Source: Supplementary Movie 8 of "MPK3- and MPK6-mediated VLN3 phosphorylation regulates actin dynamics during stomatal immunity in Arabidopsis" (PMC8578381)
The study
Plants can close their stomata when they perceive microbes. The authors use Arabidopsis, including mutants of the actin-binding protein villin3 (VLN3) and of the kinases MPK3 and MPK6, to study actin in guard cells during this defence.

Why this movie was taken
It belongs to the single-filament analysis of guard cells and is the treated partner of a mock-treated movie (Supplementary Movie 7). The cells are wild-type, treated with flg22, a bacterial flagellin peptide, at 10 µM for 10 min according to the matching figure. Actin filaments are labelled with GFP-LifeAct, shown in grey (brighter means more label). Imaging was by variable-angle epifluorescence microscopy of 10-day-old plants. Single panel; the printed clock runs from 0.0 to 88.5 s over 60 frames, about 1.5 s per frame (the methods state 1 s intervals). Scale bar 5 µm. The magenta and yellow arrowheads are added annotations; the text does not explain their colours for this movie.

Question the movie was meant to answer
How do individual actin filaments in guard cells behave over about a minute and a half after a short flg22 treatment?

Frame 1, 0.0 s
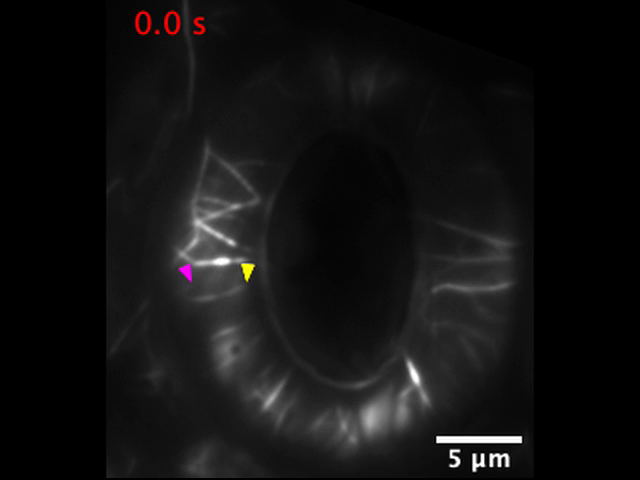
Two guard cells surround a stomatal pore, and their turgor sets its width: ion and water uptake bows them apart, while loss lets the pore close. Beneath the plasma membrane each cell maintains cortical actin, which in open stomata of other studies runs mainly radially, between the pore-side wall and the outer wall, and turns more longitudinal as stomata close (PMC6600335). Filaments grow by adding subunits, mainly at barbed ends, and are lost through severing and depolymerisation; villins such as VLN3 can bundle or sever them. Flg22 is sensed by the receptor FLS2, which activates MPK3 and MPK6, so the experiment asks how this signal alters filament turnover.

About 10 min into treatment, these cells still surround a broad dark oval, consistent with an open pore, although its rim may be the outer ledge rather than the pore's narrowest point. LifeAct shows mostly transverse filaments in both cells. One cell also has a crossing, zigzag network joined to a bright transverse strand, probably a bundle. Below that bundle lies a much fainter filament about 3.4 µm long, thin enough to be followed on its own. One arrowhead sits over its pore-side end and the other near the outer wall, in a gap where no distinct filament is visible yet. Only cortex near the surface is illuminated, so dim regions need not lack actin. One frame cannot show growth, breakage or closure.

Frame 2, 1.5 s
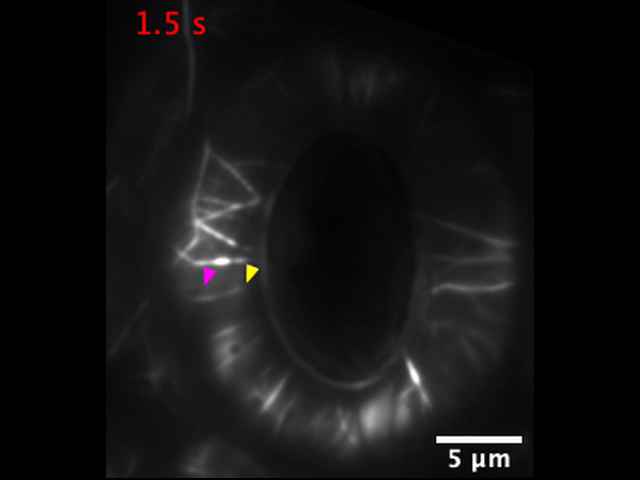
A new filament is probably starting in the gap between the bright bundle and the faint filament below it. By 1.5 s LifeAct shows a very dim strand about 1 µm long reaching inward from the outer wall, where at 0.0 s there was only haze, and an arrowhead now points down at its pore-side end. In guard cells studied elsewhere, radial filaments elongate at about 0.4 µm per second (PMC6600335), so growth should add roughly 0.6 µm per frame here. The earlier arrowhead partly covered this place, so the strand may have begun before 0.0 s, and rising into the illuminated layer would look similar in two frames.

The bright actin holds still. The bundle keeps its length, its bright middle and its join to the zigzag network, and the lower faint filament keeps its ends, as expected if crosslinking or attachment steadies them. The pore outline is unchanged, since stomatal closure takes minutes rather than seconds.

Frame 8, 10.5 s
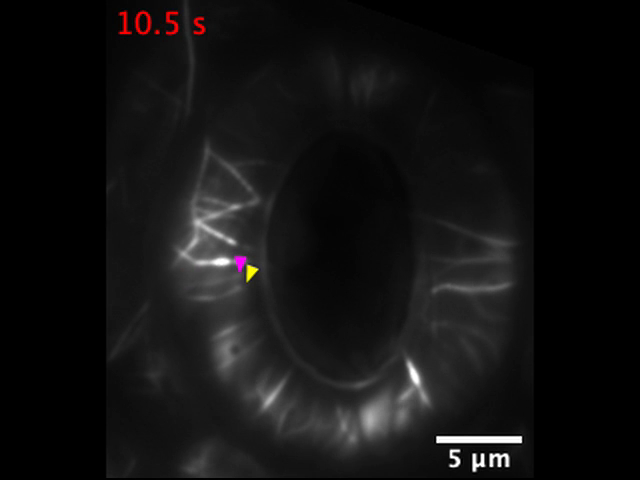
A single filament grows across the cell from the outer-wall side toward the pore, then stops. Between the bundle and the lower faint filament, LifeAct fills in a thin strand whose pore-side end advances about 2.1 µm between 1.5 and 6.0 s, in step with the moving arrowhead, while its outer-wall end stays put. That is close to 0.5 µm/s, similar to the 0.4 µm/s reported for radial filaments in guard cells (PMC6600335). Because the visible strand lengthens from about 1.2 to 3.3 µm with one end fixed, elongation, probably at a barbed end, explains it better than sliding or the whole filament rising into the illuminated layer. From 6.0 to 10.5 s the end holds its place just short of the pore-side wall; capping, the end of available cortex or attachment could each stop it.

The new filament runs nearly parallel to the lower one without merging with it, so no bundling is visible. The bright bundle, the zigzag network and the opposite cell's transverse filaments persist over these 9 s. One growing filament cannot show that flg22 altered growth.

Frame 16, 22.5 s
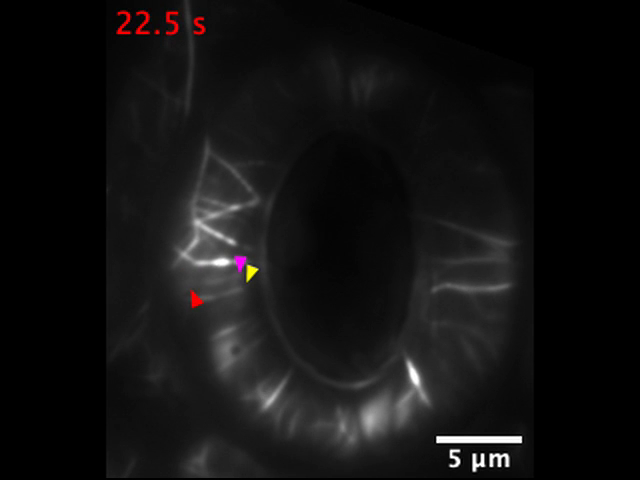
The new filament stays at full length, about 3.2 µm, with its pore-side end still for about 16 s: growth has switched to a pause without immediate shrinkage. Capping of its barbed end, as capping protein does in other plant cells, would give such a pause, as could attachment near the pore-side wall or a tip that leaves the illuminated layer. LifeAct cannot separate these.

The lower filament also keeps both ends and most of its shape. At 22.5 s a different kind of arrowhead appears at its outer-wall end. Similar markers indicate severing points in another guard-cell actin study (PMC6600335), so the authors may place a break here. The marker hides the critical stretch, no gap is visible and the rest of the filament keeps its place, so severing is not shown.

Near the lower end of the same cell, a side strand beside a bright bundle becomes clearer and begins to curve, probably through filament movement or growth. The bundle, zigzag network and pore outline are unchanged.

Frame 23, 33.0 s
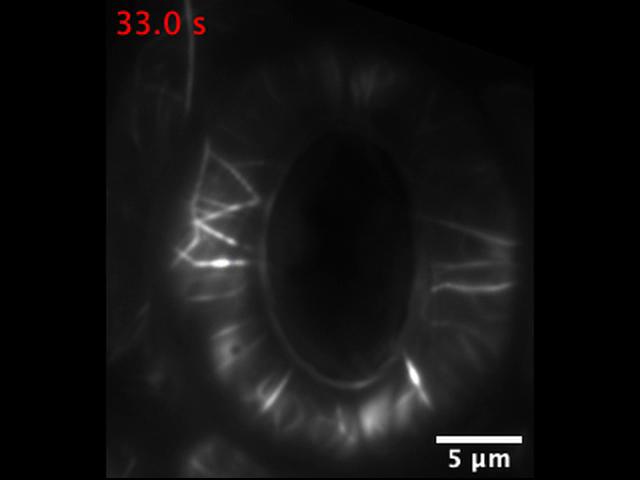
The filament that grew at the start is now less stable than its neighbours. From about 30 s it dims, and by 33.0 s, with all arrowheads gone, its pore-side half is barely visible while the outer-wall half remains. Disassembly from the end that had been growing would fit, but so would bending or drifting out of the illuminated layer; no break is resolved.

The lower filament remains whole. Once its marker is removed by 25.5 s, LifeAct still reaches the earlier outer-wall position, so a break there is unsupported, unless the pieces stayed in line or rejoined. Its pore-side end now curls slightly upward, a sign that this end is loosely held. The bright bundle above both filaments shows a thin, beaded pore-side part that has kept its position since 1.5 s, as expected if crosslinking slows its turnover.

Near the lower end of this cell, the side strand curves into a hook and a rounded actin outline becomes clearer beside it, probably filaments buckling or wrapping an organelle. The pore outline is unchanged.

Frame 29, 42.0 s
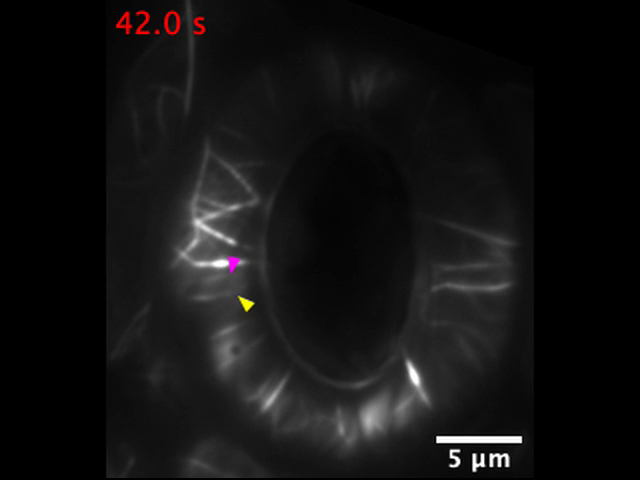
Both thin filaments now lose length from their pore-side ends while the bundle does not. The lower filament's upward-curled tip goes first: its end drops back about 0.6 µm toward the outer wall between 33.0 and 36.0 s, then holds through 42.0 s. At 34.5 s the authors put at that tip the kind of marker used earlier at the outer end, then an arrowhead following the new end, as if they saw a severing there. A rapid loss followed by a pause fits severing better than steady subunit-by-subunit depolymerisation, but no clean gap or released fragment is resolved in the surrounding haze, and levelling of the curled tip may account for part of it.

The filament that grew at the start becomes clear again by 36.0 s, so much of its fading was movement in depth. Its pore-side end, however, returns about 0.5 µm short of where it had paused, which favours real shortening as well.

The bundle, the zigzag network and the pore outline are unchanged.

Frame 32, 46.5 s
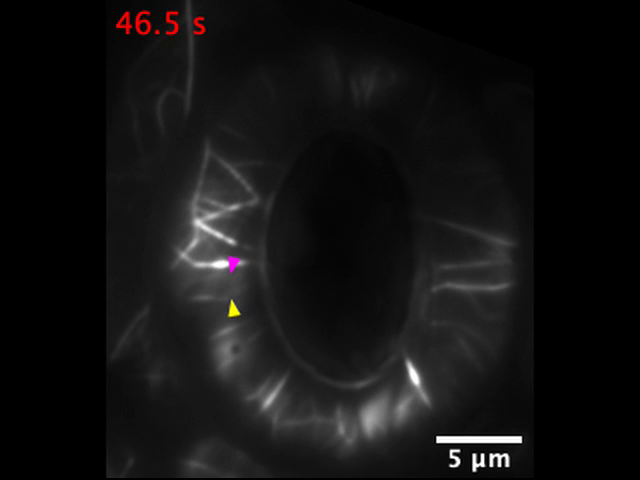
The lower filament loses another short piece from its pore-side end. That end holds until 43.5 s, then at 45.0 s LifeAct stops about 0.4 µm closer to the outer wall and stays there at 46.5 s, while the outer-wall part does not move. A second abrupt retreat in the same direction favours real shortening over a tip merely sinking, and the jump followed by a pause suggests severing, for instance by ADF/cofilin or a villin. Levelling of the end from its upward bend could account for some of the loss, and no released fragment is visible.

The filament just above it fades again at 45.0 s along its pore-side half, as expected for thin actin drifting through the illuminated layer. Near the lower end of the cell, a strand running lengthwise becomes clearer, probably by moving into that layer. The bundle, zigzag network and pore outline hold.

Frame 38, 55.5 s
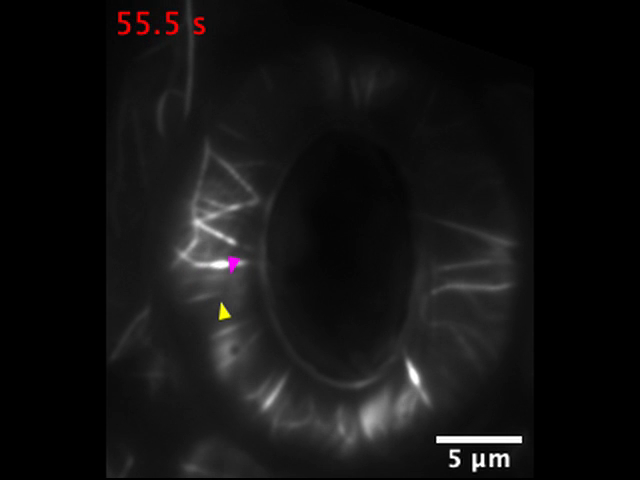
The lower filament shortens again from its pore-side end in an abrupt step. That end holds until 51.0 s, then by 52.5 s LifeAct stops roughly 0.5 µm closer to the outer wall, where the arrowhead now points, and stays there. Losing that much within one frame, after a pause of several seconds, favours severing near the tip, by ADF/cofilin or a villin, over subunit-by-subunit depolymerisation. However, no break or released fragment is visible.

The remaining filament also tilts, its pore-side end rising and its outer-wall end dipping, probably because it has lost an attachment or is being moved by the cytoplasm. Part of the apparent loss could therefore still be the tip leaving the illuminated layer.

The filament above it is clear at 48.0 to 49.5 s, fades, and starts to return by 55.5 s. These reversals show that this filament drifts in depth, whereas the lower filament's losses have not reversed. The bundle, zigzag network and pore outline hold.

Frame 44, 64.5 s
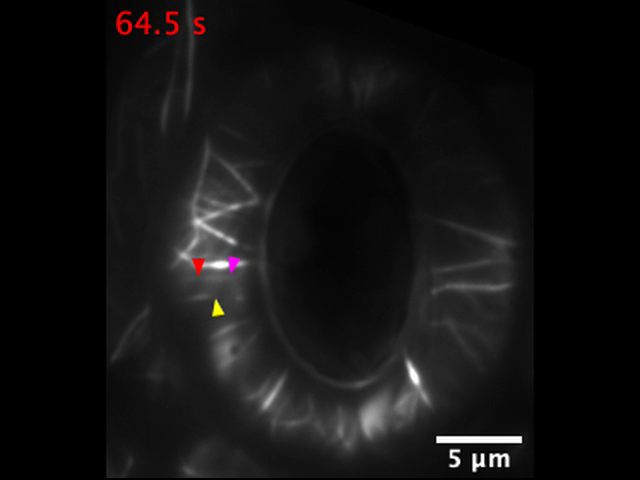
The lower filament loses actin in another step and then pauses, as repeated severing near its pore-side end would predict. In LifeAct that end drops back roughly 0.4 µm toward the outer wall by 57.0 s, then stays near its new position through 64.5 s. By 63.0 s a dim spot becomes distinct nearly in line with it, close to the pore-side wall. It could be leftover or newly assembled actin, but it was not seen separating from the filament.

The filament above it is back from 57.0 s, and its pore-side end lies where it did at 36 to 42 s, so it has neither regrown nor clearly shortened since. At 64.5 s a severing-style marker points down at its outer-wall part. LifeAct is weak there but was already weak before, so no new break is shown. The bright bundle and zigzag network hold.

In the neighbouring epidermal cell a looped filament straightens, probably pulled by myosin-driven streaming or released from an attachment. In the opposite guard cell, thin oblique filaments become clearer, by growth or movement into the illuminated layer. The pore outline is unchanged.

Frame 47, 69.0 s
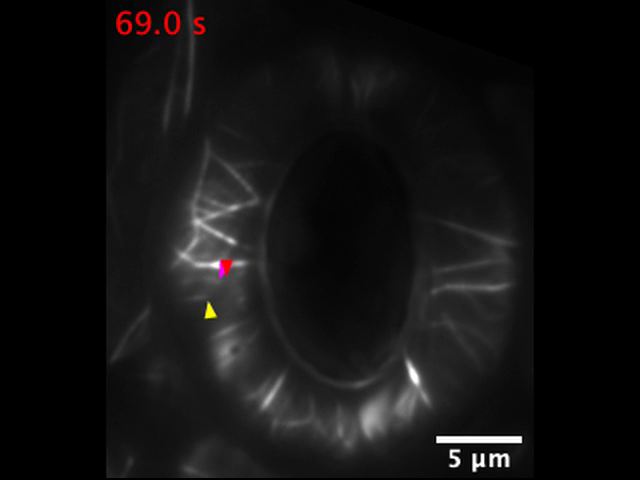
Both thin filaments lose more of their pore-side ends, while the bundle beside them stays whole. The lower filament steps back again, by about 0.4 µm at 66.0 s, and then dims slightly. Its losses now form a series of short steps separated by pauses, as repeated severing near one end would produce. The filament above it brightens and becomes distinct by 67.5 s, and its pore-side end draws back roughly 0.5 µm between 64.5 and 69.0 s. Severing-style markers point at both ends of its brighter stretch, and at 69.0 s an arrowhead follows the retreating end. Severing followed by depolymerisation would fit, but LifeAct shows no gap at either marked place, and the filament also bows slightly, so movement may contribute.

Where the outer marker lifts off by 69.0 s, the bundle runs unbroken from its bright middle to the zigzag join. The dim spot near the pore-side wall persists, and the pore outline is unchanged.

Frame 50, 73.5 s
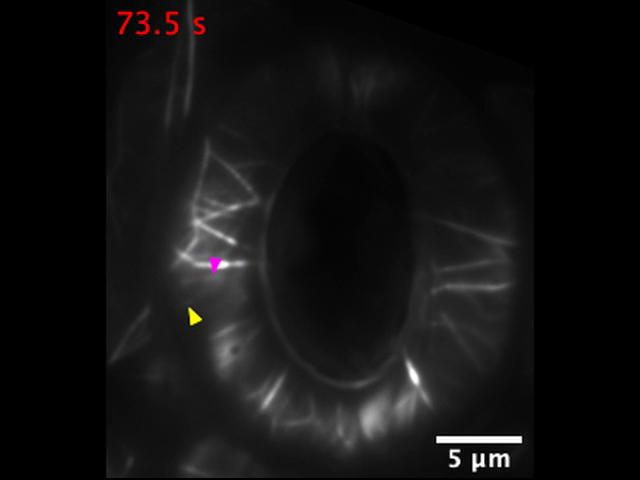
The lower filament finishes disappearing, leaving the bright bundles in place. At 69.0 s about 1.3 µm of it was still visible. Its pore-side end then drops back roughly 0.7 µm by 70.5 s, the largest step so far, only a dim outer-wall trace remains at 72.0 s, and no distinct filament is left at 73.5 s. Repeated severing followed by depolymerisation of the remnant, for instance by ADF/cofilin, would fit the stepwise losses. The last piece dims along its length rather than clearly shrinking from one end, however, so sinking out of the illuminated layer remains possible for it. The dim spot near the pore-side wall also fades into haze.

The filament above it seems to follow. Its arrowhead moves about 0.4 µm toward the outer wall at 70.5 s, and LifeAct beyond it turns faint and blurred while the outer-wall part stays visible. Shortening from the pore-side end would explain this, but that filament has faded and returned before. The bundle, zigzag network and pore outline hold.

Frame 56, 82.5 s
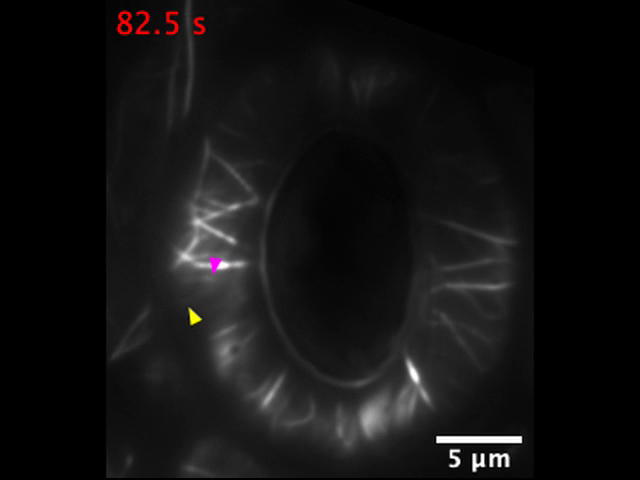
The lower filament stays gone for the whole 9 s, which favours real disassembly over a brief dip out of the illuminated layer, although lasting displacement deeper into the cell cannot be excluded. The filament above it behaves differently: a short segment sharpens at about 78.0 s, blurs at 79.5 to 81.0 s, and is back by 82.5 s, as actin drifting in depth would. At 78.0 s this segment reaches about 0.4 µm past the authors' arrowhead, so the shortening that arrowhead implied was at least partly a loss of focus. Even so, no strand returns near the pore-side wall, where this filament's end paused early in the movie.

The bundle keeps its bright middle and both ends. Beside its join to the zigzag network, a thin strand roughly parallel to the bundle becomes clearer by 82.5 s. It could be growing from the join or peeling off the bundle, but no advancing tip is visible, so movement into the illuminated layer is as likely.

Near the lower end of this cell, the lengthwise strand bends into a smooth hook, probably pushed or pulled by cytoplasmic movement. The pore outline is unchanged.

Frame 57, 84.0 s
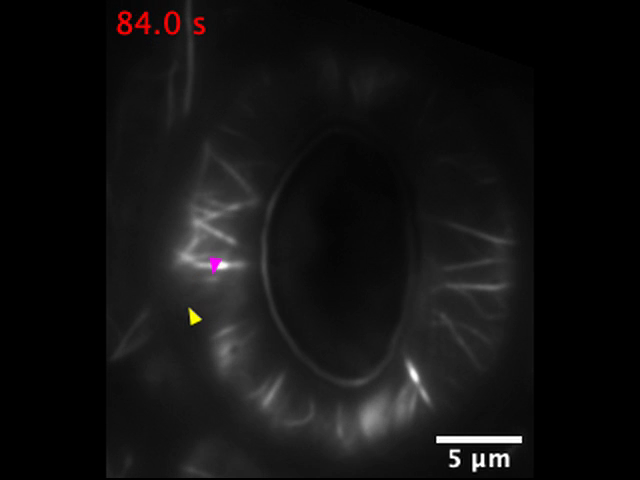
The actin array probably does not reorganise in this 1.5 s; the guard cell or the focus has shifted in depth. In LifeAct the zigzag network, its join to the bundle and the bundle's pore-side end all soften and dim together, yet the strands keep their positions. At the same time the pore rim sharpens into a thin line, most clearly beside this cell. Severing or depolymerisation would be expected to remove individual filaments, not dim a whole neighbourhood while leaving its geometry intact.

The bundle's bright middle persists, as overlapping filaments would allow, and the short segment of the thin filament just below it remains distinct. The lower filament is still absent, but with this change in depth its absence adds little to the case for disassembly. The thin strand beside the join blurs along with its neighbours and shows no advancing tip, so growth there remains unsupported. The change at the rim comes from a different level of the pore wall entering focus and is no evidence of closure.

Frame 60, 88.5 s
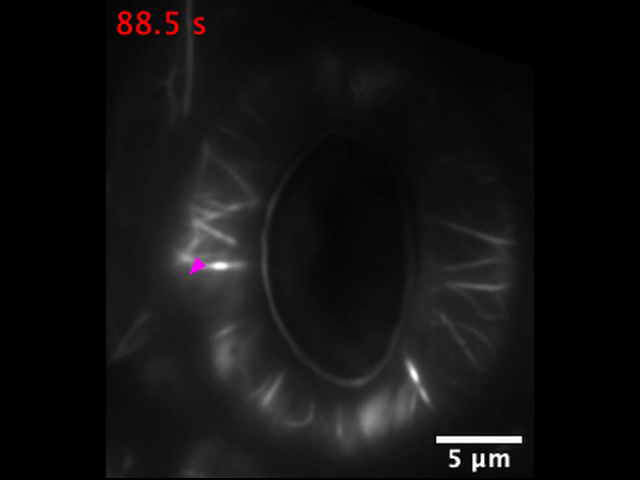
The last trace of the filament that grew at the start disappears. Its remaining segment, about 1.2 µm long, is still distinct at 85.5 s, fades sharply by 87.0 s and is gone at 88.5 s. The arrowhead follows it with two moves, of about 0.4 and 0.9 µm, toward the outer wall. The depth shift at 84.0 s does not explain the loss, because blur in the surrounding network changes little afterwards and the segment survived that shift. Depolymerisation, perhaps after severing, would fit, but this filament has faded and returned before and the movie ends too soon to exclude another return.

The bundle beside it ends the movie intact, with its bright middle in place. In the neighbouring epidermal cell, a thin strand kinks toward a lengthwise cable, probably under force from myosin or streaming.

Over 88.5 s, this guard cell keeps its bundles while one thin filament grows, pauses and is lost, and another is lost in steps, probably by severing and depolymerisation. The pore shows no clear closure, and whether flg22 altered turnover depends on comparison with many mock-treated filaments.

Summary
Guard cells set pore width through turgor, while cortical actin is remodelled by growth, bundling, severing and depolymerisation. Flg22 signals through FLS2 to MPK3 and MPK6, which could act on this turnover. Here, LifeAct shows a stable zigzag network and bright bundle in one guard cell and mostly transverse strands in the other. Below the bundle, two thin filaments turn over. The upper one grows toward the pore at about 0.5 µm/s until 6 s, pauses at about 3.2 µm until about 30 s, then shortens by about 0.5 µm, fades and returns several times, and is gone by 88.5 s. The lower one, about 3.4 µm long, loses its pore-side end in steps of about 0.4 to 0.7 µm near 36, 45, 52.5, 57, 66 and 70.5 s and has disappeared by 73.5 s. A shift in depth blurs much of the network from 84 s. The pore does not clearly narrow.

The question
The movie answers the question well for two filaments. After flg22, a thin filament can elongate at a rate close to the 0.4 µm/s reported for radial guard-cell filaments (PMC6600335), stop, and later be lost, while a neighbour shortens in steps separated by pauses. Those steps average only about 0.06 µm/s between 33 and 69 s and fit repeated severing by ADF/cofilin or a villin, but no gap or released fragment is resolved, so the authors' probable severing markers are not confirmed by LifeAct. The bundle barely changes. The upper filament's loss is less certain because it also drifts in depth. In the mock movie, a thin oblique filament likewise becomes visible within about 6 s and bright bundles persist, so these behaviours are not in themselves a flg22 effect. Changes in rate or frequency, and any role of VLN3 or the kinases, need many filaments and the mutants.

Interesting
The lower filament shortens from its pore-side end while its outer-wall part stays until the last seconds. One end may be more exposed to severing, or the other protected by an attachment. I am fairly sure of the direction and the steps, but not the cause. Tracking many filaments with labelled ADF or VLN3 and several focal depths would test it.

The upper filament stops growing just short of the pore-side wall and holds for about 24 s before shortening. Capping, followed by severing or uncapping, is a guess. The pause is clear, its cause is not. Labelled capping protein, or its mutants, would test it.

At the lower end of the same cell, one strand curves into a hook by 33.0 s, and a different, lengthwise strand forms a smooth hook by 82.5 s. A looped filament in the neighbouring epidermal cell straightens between 55.5 and 64.5 s. Myosin or streaming may be bending flexible actin. The shape changes are fairly clear, the force unknown. Myosin mutants or inhibitors, with organelles labelled, would test it.

